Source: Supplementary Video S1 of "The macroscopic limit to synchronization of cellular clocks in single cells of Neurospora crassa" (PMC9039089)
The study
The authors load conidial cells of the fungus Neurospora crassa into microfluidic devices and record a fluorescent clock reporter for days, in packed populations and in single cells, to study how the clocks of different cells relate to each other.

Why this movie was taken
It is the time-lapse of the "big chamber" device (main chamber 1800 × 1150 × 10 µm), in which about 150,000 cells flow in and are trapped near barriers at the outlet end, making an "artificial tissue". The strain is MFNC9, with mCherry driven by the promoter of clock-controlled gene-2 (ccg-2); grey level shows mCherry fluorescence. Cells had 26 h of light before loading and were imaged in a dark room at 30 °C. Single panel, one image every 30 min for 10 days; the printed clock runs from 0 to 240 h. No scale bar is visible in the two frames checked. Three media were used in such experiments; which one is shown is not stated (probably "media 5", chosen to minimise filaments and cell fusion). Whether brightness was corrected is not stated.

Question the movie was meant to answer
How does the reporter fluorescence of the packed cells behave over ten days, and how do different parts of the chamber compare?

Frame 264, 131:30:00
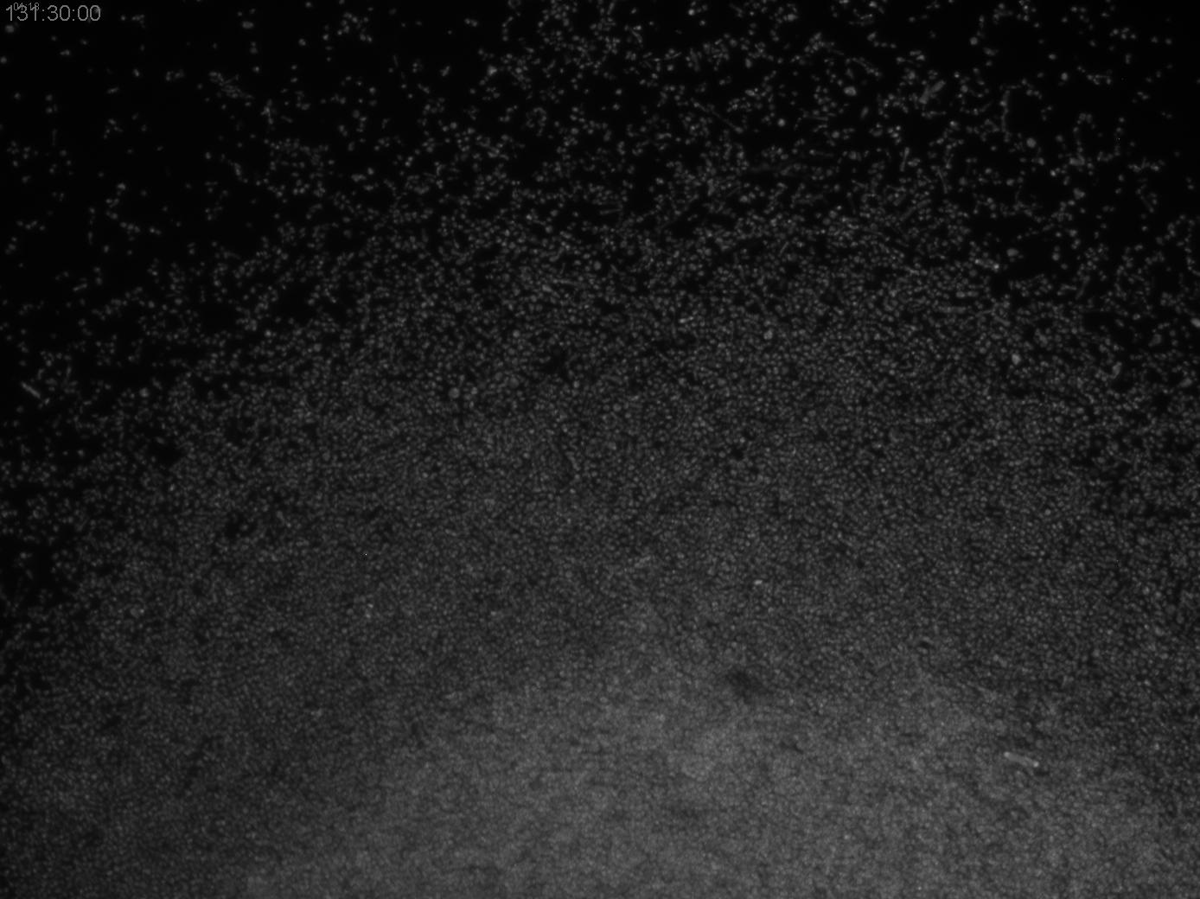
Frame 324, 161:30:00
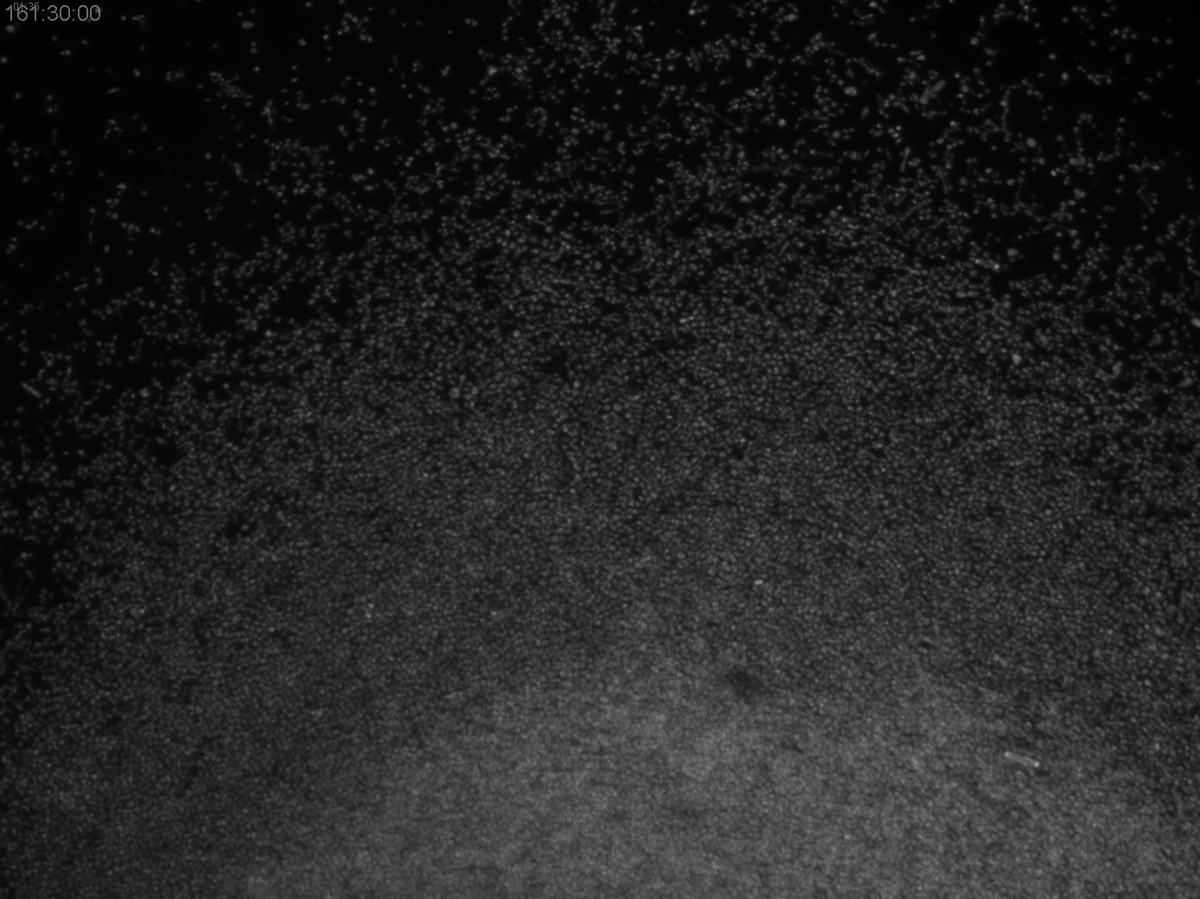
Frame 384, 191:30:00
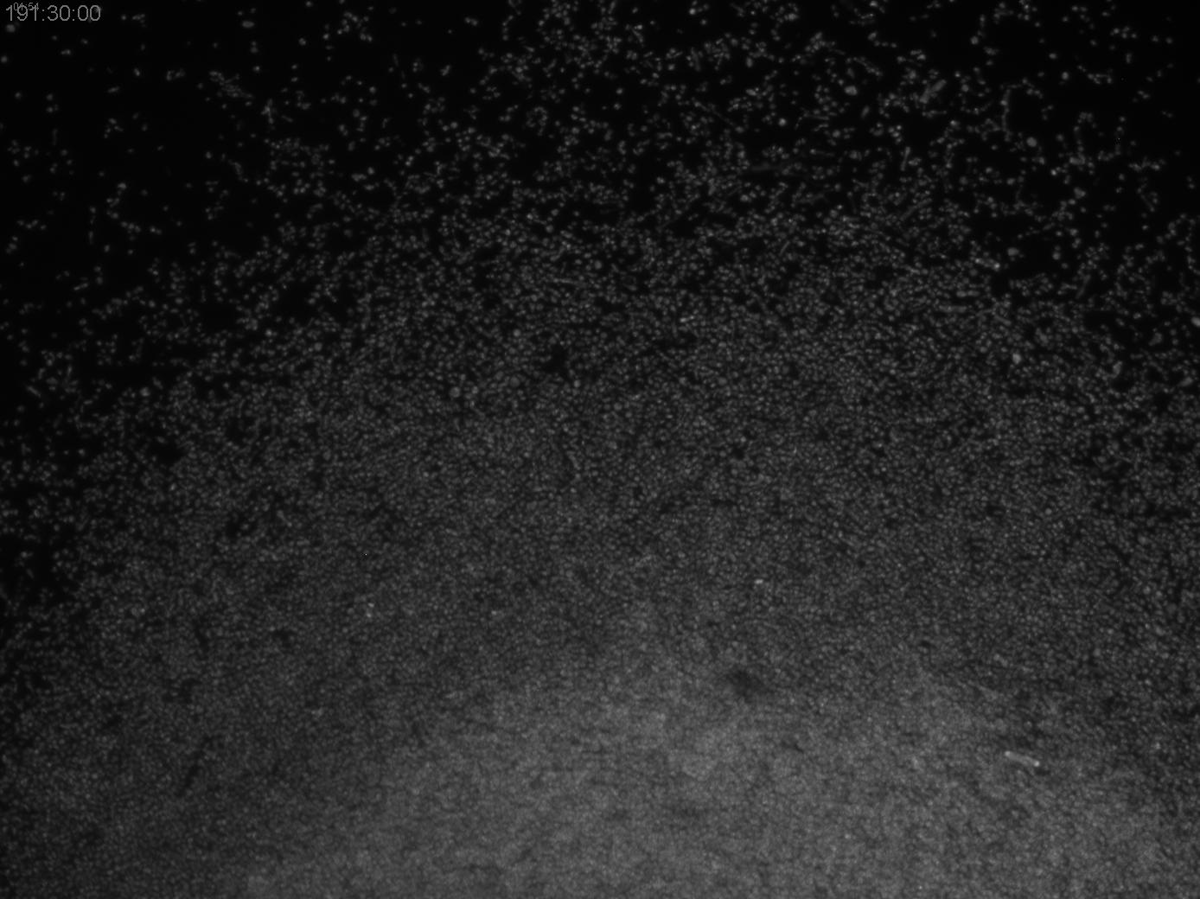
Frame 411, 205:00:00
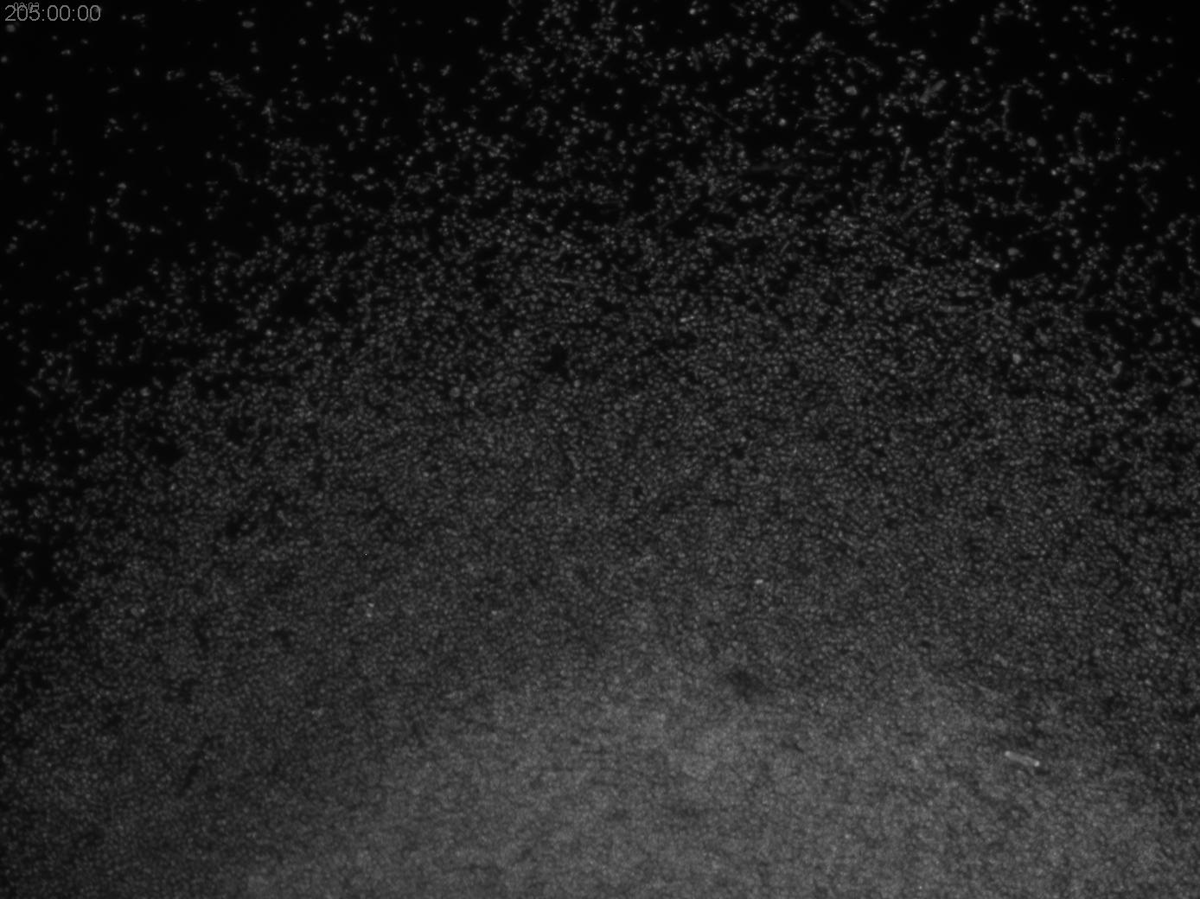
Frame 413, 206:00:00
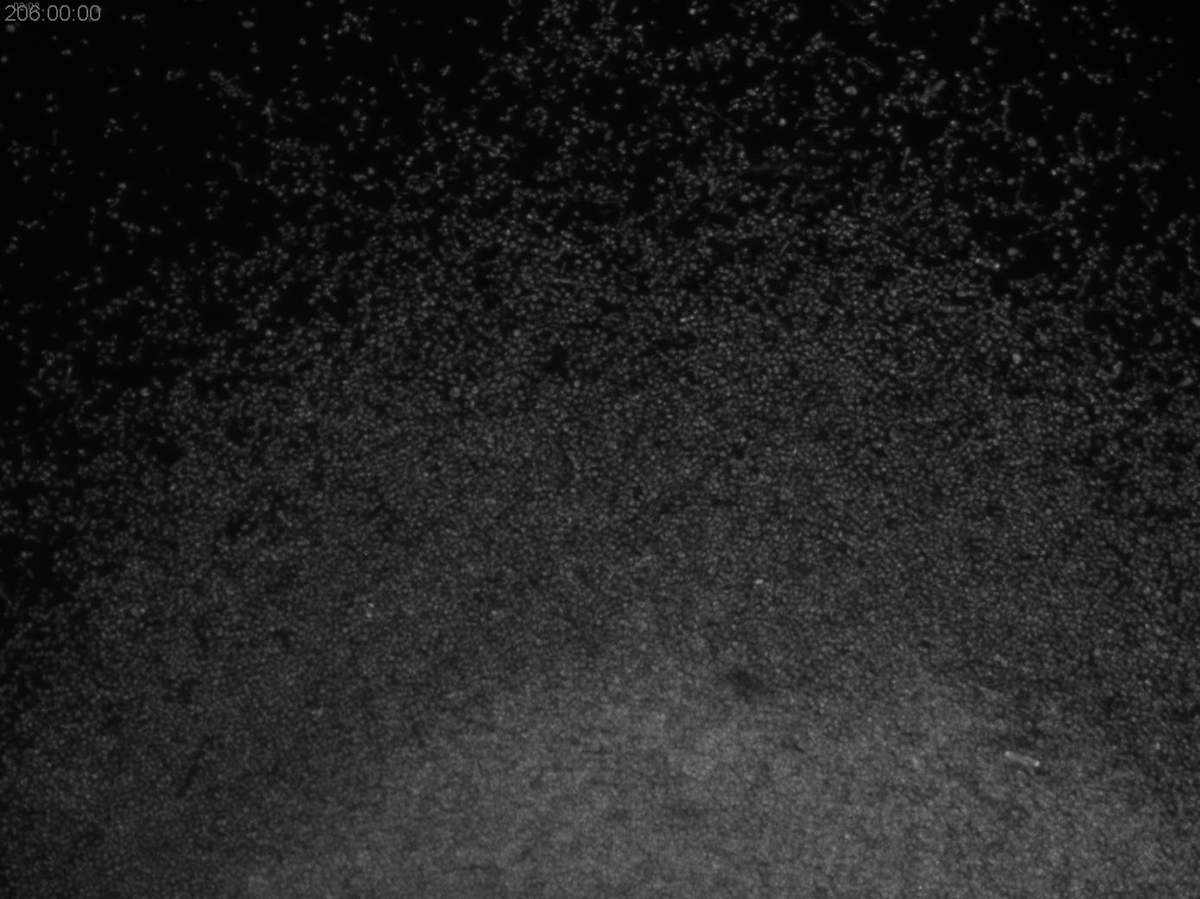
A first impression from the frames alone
A long rod loses mCherry from one end only, as if one compartment emptied. Seen in the followed frames (notes): the longer rod goes dark from one end while the other end keeps its signal, and a short rod beside it fades within hours without moving. A free cytoplasmic protein should leave a single open compartment as a whole. Established: Neurospora hyphae and arthroconidial chains have septa, and Woronin bodies can plug septal pores after damage. Inference: one compartment may have failed and been sealed off from a surviving sister, even in non-growing cells under starvation-like conditions. It is one example, so it is suggestive only.

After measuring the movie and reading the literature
One end of a fungal rod goes dark first
In a ten-day movie, one rod-shaped fungal body out of 116 long objects lost its red protein from one end up to a fixed edge, as if one compartment failed first, but the rest dimmed too and a row of touching spores could look the same.

This is one rod in one movie. The tests that would show a cross-wall, a plug or a dead cell (wall stain, dead-cell dye, bright field, hex-1 mutant) cannot be run on it, so the mechanism is untested. The observation itself holds.

The rod lies on the left flank beside a short rod. The short rod fades at frame 325 and the rod's upper-left end at frame 333, each over about four hours. The new edge then stays within about 0.2 px for 30 h, at a dip already present in the profile from frame 220. Nearby cells keep their brightness (median ratio 1.02 in 32 spots, which appear to include the short rod), and the lost signal does not reappear in the remainder. Lamp, bleaching and drift do not explain it. Such lasting drops are rare: 7 of 1,631 sparse spots, two of them these neighbours. Of 116 elongated objects, four passed an asymmetry cut and only this one is a clear case.

Separate units are the best explanation (about 0.70), but several measurements go against a sealed sister compartment. The remaining segments dim from the same time and in step, by about 20% at frame 340 and 40% at frame 400. A second segment goes at about frame 418, but over 12 h and with a creeping edge. Touching round cells elsewhere passed the same cut, so a chain of touching conidia, one of the first reader's own refuters, stays open at about one in four.

The rod also has a history that the first reader missed. At 7-13 h it shortened by about a third, and the dip moved about 6 px with the body. Its centre-line signal did not fall, although whole-object sums could not confirm this and a focus change may contribute. The dip was therefore not a wall fixed in an unchanged rigid tube: either the whole fragment shrank or the units can slide.

The source paper does not mention the event in the passages, captions and two figures checked; it gives 20% or less loss of viability over ten days. Figs 2 and 4 were judged from captions. The nearest opened paper shows a ruptured cell emptying while its neighbour is protected by pore sealing; wounding work in other fungi agrees. What is left as new is small: one unprovoked, hours-long, segment-limited loss in a non-growing preparation, with neighbours that were not fully spared.

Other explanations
1. Chain of touching conidia or arthroconidia (counted above, 0.25). For: beaded profile, segments 5-7 px and so about conidium-sized, D is a separate cell off the end, the dip moves with the body, and touching cells at (325,1163) passed the same asymmetry cut. Against: smooth at frames 1-6; B, C and C2 dim in step. Not excluded.
2. Vacuole swelling or protein breakdown in one end, 0.08. For: would give a dark end. Against: swelling alone should shift signal, and none is gained. Needs bright field.
3. Renewed retraction of the contents, 0.05. Against: signal falls instead of being kept.
4. Tilt or focus, 0.05. For: no autofocus was used and a weak diffuse tail and edge broadening appear late. Against: edge fixed for 30 h, neighbours unchanged. Shortening by tilt at frames 14-26 would need about 19-20 um of height in a 10 um chamber (scale inferred).
5. Bleaching, lamp or compression, 0.02. Against: local, with stable neighbours.
6. Something else, 0.10.

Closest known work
Nearest, opened: PMC5656841 (passages). Laser rupture of one Zymoseptoria cell bleeds GFP while the pore is sealed and the neighbour is protected (69 of 69 ruptures); blocking respiration alone moves Woronin bodies into pores. Same: one compartment empties and the neighbour keeps signal. Differs: induced, seconds not hours, known septa, neighbour protected where here it dims.
Opened: PMC10023807 (passages), Aspergillus oryzae, neighbours protected from cytoplasm loss after tip bursting. PMC2690989 (passages), Neurospora Woronin bodies seal pores after wounding; bleeding measured at lysed tips.
Abstract only: PMC5519613, Aspergillus niger compartments growing after the next is cut. PMC11189396, ccg-2 mCherry along Neurospora hyphae.
What is left as new: at most one unprovoked, hours-long, segment-limited loss in a non-growing preparation, not found in the searches made (six).

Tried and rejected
Rejected as main causes: drift, duplicate frames, global brightness, neighbour dimming, redistribution into the remainder. Searched for a second clear rod: none in 116. Step fits to the C segments gave no meaningful step: they fade. Shared local trigger for A and D: with 7 random spots a close pair arises with P = 0.146, and within 4 h with P = 0.011, but the distance and time windows were chosen after seeing the data, so this is no more than a hint. Retention of total signal during the early shortening is supported by centre-line sums only, not by whole-object sums.

